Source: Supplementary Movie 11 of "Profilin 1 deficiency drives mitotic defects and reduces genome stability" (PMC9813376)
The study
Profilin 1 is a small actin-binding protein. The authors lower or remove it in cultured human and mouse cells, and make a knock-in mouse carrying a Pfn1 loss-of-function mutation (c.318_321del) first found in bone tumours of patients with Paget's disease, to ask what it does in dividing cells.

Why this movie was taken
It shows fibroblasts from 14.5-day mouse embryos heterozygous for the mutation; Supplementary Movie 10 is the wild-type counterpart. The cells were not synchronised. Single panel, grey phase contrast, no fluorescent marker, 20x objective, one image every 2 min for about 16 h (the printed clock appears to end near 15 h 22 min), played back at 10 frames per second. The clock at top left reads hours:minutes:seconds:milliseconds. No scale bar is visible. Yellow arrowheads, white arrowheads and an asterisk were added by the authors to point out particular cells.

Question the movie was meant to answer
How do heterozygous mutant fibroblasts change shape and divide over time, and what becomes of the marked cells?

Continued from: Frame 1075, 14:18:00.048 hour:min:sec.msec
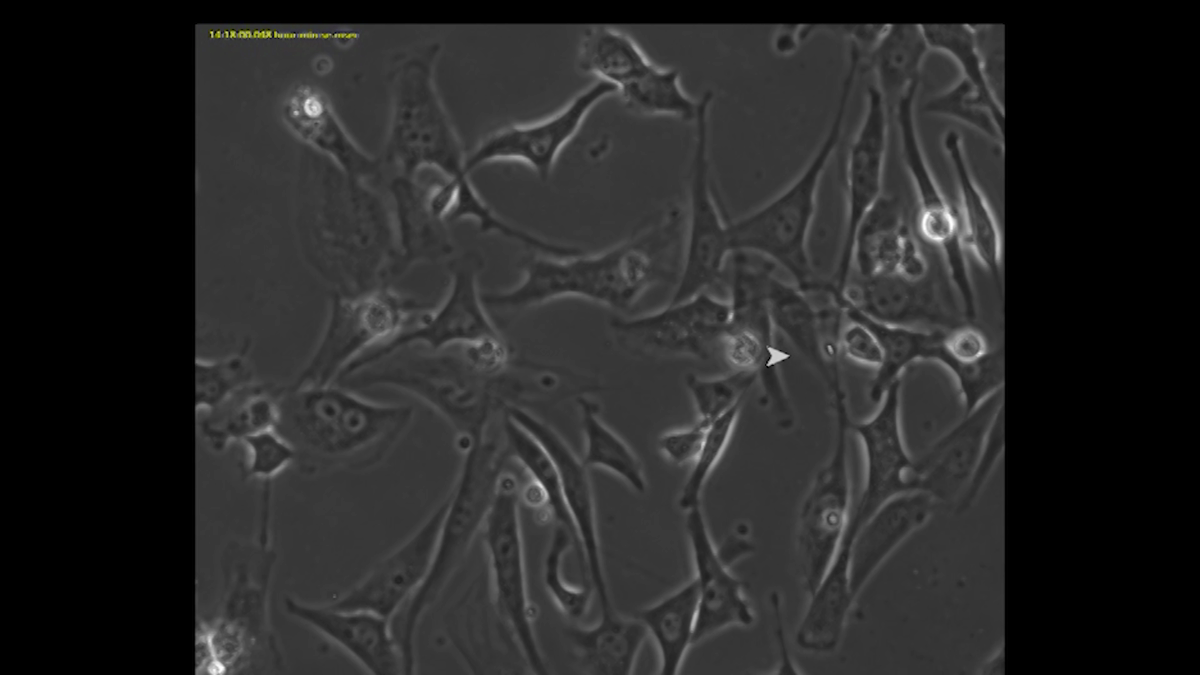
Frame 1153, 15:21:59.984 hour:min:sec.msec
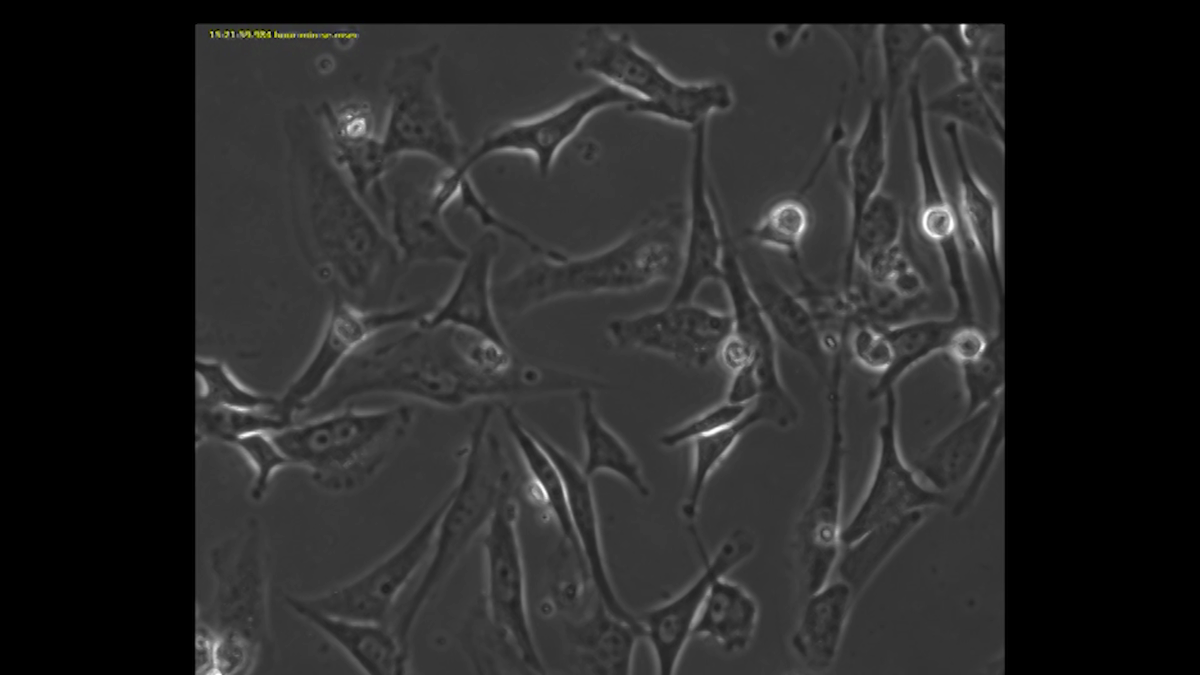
Another heterozygous fibroblast rounds up as the movie ends, but does not hold the shape. The broad triangular cell near the upper right is flat with a clear nucleus at 14:56, draws in its edges from 15:00, is a compact refractile triangle by 15:12 and a smooth sphere at 15:14. By 15:18 it is uneven, and at 15:22 a dim, angular lobe juts from a smaller bright body. A thin strand still runs from it to a dark knob at its old attachment site, as expected when adhesions release before all membrane is reeled in. This could be a very rapid, ragged mitotic exit or rounding that fails; no daughters are seen.

The sphere on the upper-right spindle cell has now been round for about five and a half hours, so arrest, death or poor attachment is likelier than normal mitosis. The lower left-hand cell keeps its two nucleus-like discs, supporting stable binucleation. The far upper-left debris shrinks and travels with a flat, live neighbour.

Overall, these cells usually round promptly, but their exits vary: some divide cleanly, several bleb raggedly, and several respread as one cell. Only comparison with wild-type cells can attribute this to reduced profilin.

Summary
To divide, these heterozygous fibroblasts release their adhesions, round up under a tense actin cortex, pinch in two with an actin-myosin ring and respread. Most rounded within 10 to 30 min, from the first marked cell (within about 12 min) onward. Exit varied. Two lower-edge cells divided into equal daughters (7:40–7:46 and 9:36–9:46). Others blebbed first. The upper-left, upper-centre and one central cell then probably divided (3:58–4:28, 7:24–8:12, 9:42–10:10), while the asterisk cell split into three spreading products (2:24–3:00). A vesicle-rich central cell blebbed at 10:08, stretched into an arch and merged back into one body by 11:06. The first marked cell stayed round for about four hours, then flattened from 4:16 as one cell. At least one cell collapsed and was lost (8:38–11:14). Flat cells kept crawling and spreading, so their edge actin remained dynamic.

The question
The movie answers largely. The authors' legend gives yellow arrowheads as cytokinesis failures, white ones as cells struggling to round, and the asterisk as a division into three; the frames broadly agree. The first yellow-arrowhead cell exits very late (to 4:28) and keeps many nucleus-like discs. The second rounds at 4:48, respreads as one disc-filled body by 5:42 and is very probably the cell that dies at 9:00. The upper left-hand cell rounds, blebs at 7:50 and respreads undivided; its nuclei are unclear. The lower one respreads undivided and, followed continuously, shows two nuclei from about 11:00 to the end. The patch white-arrowhead cell stays half-rounded to the end; the lower-left one stays lobed for about two hours. Without DNA labelling or counts, a profilin effect is unproven.

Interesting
1. Blebbing at exit is common (2:26–2:34, 7:24, 7:50, 10:08), but it is not specific to the mutant: in the wild-type movie one cell divides cleanly (2:42–2:58) and another blebs violently (5:38–5:52). What stands out here is respreading as one cell. Count both outcomes, image myosin II, RhoA activity and ezrin live, and restore Pfn1.

2. Two adjacent cells had long mitoses: the first marked cell, and a neighbour round from about 3:26 to 5:30. Neither gave visible daughters. This could reflect checkpoint arrest, crowding or coincidence; confidence is low. Label chromosomes, inhibit Mps1, and compare sparse with dense cultures.

3. Some round cells fail to respread: the upper-right sphere persists from about 9:50 to 15:22, and a central one floats off by 14:12. The asterisk's third product rounded again at 4:12 and spread only after 7:30. Weak adhesion could be limiting, though some spheres may be arrested or dying; persistent spheres and dying cells also occur in the wild-type movie. Label paxillin, use a caspase reporter, and vary fibronectin.

